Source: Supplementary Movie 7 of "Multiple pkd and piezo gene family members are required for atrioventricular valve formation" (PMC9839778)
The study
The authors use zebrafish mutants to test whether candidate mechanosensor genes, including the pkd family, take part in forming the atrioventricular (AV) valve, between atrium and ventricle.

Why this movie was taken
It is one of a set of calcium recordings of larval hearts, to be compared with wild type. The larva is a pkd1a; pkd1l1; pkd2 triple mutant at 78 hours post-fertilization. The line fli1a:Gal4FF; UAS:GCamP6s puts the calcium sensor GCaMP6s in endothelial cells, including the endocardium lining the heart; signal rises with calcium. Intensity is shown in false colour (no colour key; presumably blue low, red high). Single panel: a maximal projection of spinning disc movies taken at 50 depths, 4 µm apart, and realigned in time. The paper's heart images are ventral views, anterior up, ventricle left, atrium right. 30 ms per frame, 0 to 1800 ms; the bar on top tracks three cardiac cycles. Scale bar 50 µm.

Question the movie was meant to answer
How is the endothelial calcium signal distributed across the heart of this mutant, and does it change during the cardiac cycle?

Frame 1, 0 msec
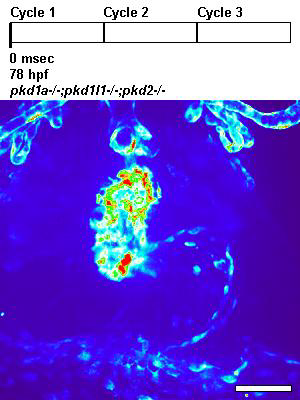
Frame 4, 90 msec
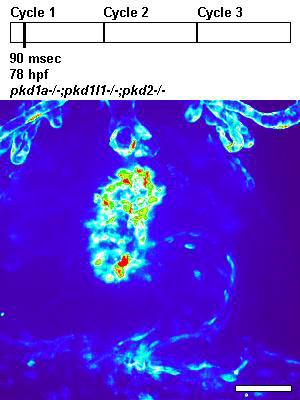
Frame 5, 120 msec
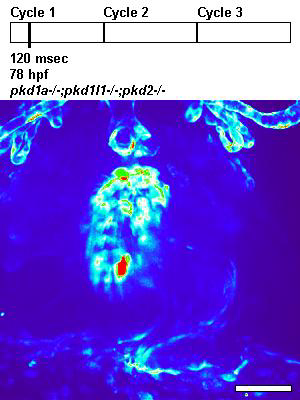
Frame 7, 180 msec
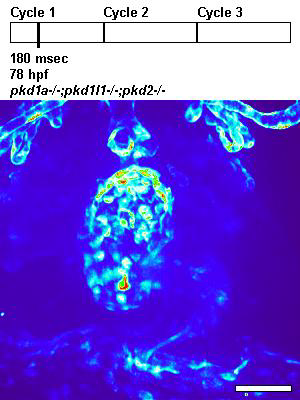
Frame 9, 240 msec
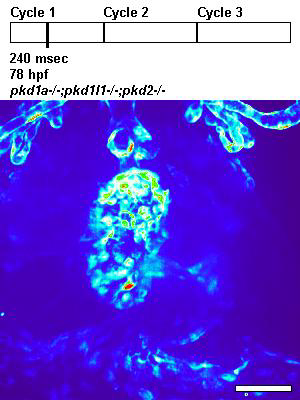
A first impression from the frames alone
The strongest GCaMP6s signal in the lower heart lies in an apical group, not at the presumed AV canal. Seen: one compact group sits at or near top scale through nearly all three beats, while the presumed canal patch never exceeds moderate signal. Noted earlier: in the study's wild-type recording, canal cells reach top scale, with the brightest clump on the canal's ventricular side. Inference: this group could be canal or valve-type endocardium that is displaced or has failed to stay at the canal. It could also be a polycystin-independent calcium hotspot, a few cells with high Gal4 expression, or overlapping cells. The first option would mean loss of polycystins changes where active cells sit as well as how strong they are.

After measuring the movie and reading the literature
Mutant heart's bright cell clump is probably ordinary
In one mutant fish larva a small clump of cells in the lower ventricle stays the brightest calcium-sensor spot there through three heartbeats, but one normal larva has a similar clump at a similar distance from the valve canal and a second mutant shows none this bright, so the movie does not show that active cells have moved.

What could not be tested comes first. No stable fluorophore, valve marker, depth data or separate traces of the six mutants were available, so the identity of these cells and the cause of their brightness remain unknown.

The bright group is real in the one mutant calcium movie. It exceeds 0.9 of the colour scale in 59 of 61 frames and never falls below 0.82, while the presumed canal patch peaks at 0.23-0.50. The pattern repeats in three distinct beats. With the ventricle contracted the group is a rod about 21 by 8 µm; as the ventricle fills it shrinks to a small spot lying lower. It is the brightest object of the lower ventricle, not always of the heart: cells nearer the outflow match it in systole and exceed it at frame 11 (0.96 against 0.82). At expanded frame 9 it leads (0.99 against 0.88), so squeezing alone is unlikely to explain it. Red is clipped, so true brightness is unknown.

'Apical' is less secure. The group is near the bottom of the ventricle, but the canal enters that same end, and in the contracted heart its upper end comes close to the inlet.

The displacement reading is not supported. The one wild-type movie has a compact top-scale clump in 18 of 18 first-cycle frames, also ventricle-side, about 23 µm from the canal centre against about 26 µm in the mutant. Of two mutant larvae seen, only this one has such a group low in the ventricle. The paper finds no significant loss of superior-leaflet cells. Against my reading, the wild-type clump sits above its canal and the mutant group below, and a second wild type in Fig. S4 shows no clear clump at the size I viewed. The mutant canal patch is smooth, suggesting blur or depth, but atrial cells are nearly as smooth.

The simplest account is a normal ventricle-side bright cluster made conspicuous by a dim canal. Uneven Gal4/UAS expression, which can vary between larvae, may add to it or replace it.

The paper already states that mutants lose canal signal but keep ventricular signal. Its mutant average has a ventricle-side bump near 64% of tube length in atrial diastole only, the phase at which this group is largest. Whether this larva contributed is unknown. A reviewer noted that the mutant images looked too bright in the ventricle, and the authors selected others.

One modest idea remains: ventricle-side endocardium, perhaps inner-curvature valve progenitors, may keep high calcium without polycystins. A ratiometric sensor, a stopped heart in 3D and the six separate traces would test it.

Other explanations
1. High or variegated Gal4/UAS expression in a few cells, about 25%; it could also supply the brightness in the best explanation. FOR: GCaMP6s is single-colour with no reference dye; UAS lines can be variegated, with a different pattern in each larva (PMC9928119); absent at this strength in the second mutant. AGAINST: nothing direct; untested.
2. Overlap, foreshortening or compaction in a maximum projection, about 8% as the whole cause. FOR: area and disc brightness change about twofold or more with shape, and the group falls below other cells at frame 11. AGAINST: it leads the ventricle at expanded frame 9. It probably explains the beat-linked change, not the persistence.
3. Displaced or non-retained canal/valve endocardium caused by polycystin loss, about 5%. FOR: canal dim, group compact; the mutant average in Fig. 4d has a bump near 64% of tube length, ventricular of the canal (n=6). AGAINST: one wild type has a clump at similar distance; the paper finds no significant loss of superior-leaflet cells, with luminal and abluminal valve cells present; not seen in the second mutant. No marker test possible.
4. Mutant-specific, polycystin-independent calcium hotspot, about 5%. FOR: maintained through the beat. AGAINST: 1 of 2 mutants, clipped display, no reference dye.

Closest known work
NEAREST: PMC9839778 (source, opened). Same: canal signal lost with ventricular signal kept, and a plotted ventricle-side bump. Left as new: only that in one larva the kept signal includes one compact, persistent group.
PMC4894956 (opened at passages). Same: cells from the ventricular side of the superior canal and ventricular inner curvature contribute to valve tissue by 80 hpf, so ventricle-side valve-related cells are normal; also fli1a:Gal4FF. Differs: Kaede photoconversion, no calcium or pkd triple mutant in the passages read.
PMC9928119 (opened at passages). Same: variegated Gal4/UAS expression differing between larvae. Differs: neurons, not endocardium.
PMC6779468 (opened at passages). Cites Heckel et al. 2015 for Trpv4/Trpp2 control of endocardial calcium and klf2a. Differs: outflow tract valve; no ventricular hotspot in the passages read. Heckel et al. not opened.
PMC8794269, PMC5794256, PMC7555812 (abstracts only): valve delamination, endocardial mechanosensitivity, cardiac calcium sensors; no displaced endocardial hotspot in the retrieved text.

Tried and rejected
- Spliced or repeated frames: lag-20 differences small but not zero, so beats are distinct though very regular.
- Compression as the sole reason for rank: disfavoured, not excluded. The group leads at expanded frame 9 but is below other cells at frame 11.
- Group brightness against ventricular area (r = -0.18) is not used: the ventricle mask fails in frames 7-8 and probably their repeats. The first mask in a check was also poor (its group search began below part of the group); I discarded its areas.
- Automatic canal-ridge tracing jumps to the ventricular wall at some columns; only its contracted-phase neighbourhood is used, with eye checks.
- Absolute brightness between larvae: rejected, since colours are clipped and display scaling is unknown. Reference arch vessels differ too (95th percentile 0.41 mutant, 0.61 wild type).
- Movie 5 (brightfield) cannot show which cells are bright; it shows a triple-mutant canal entering the lower right of the ventricle.

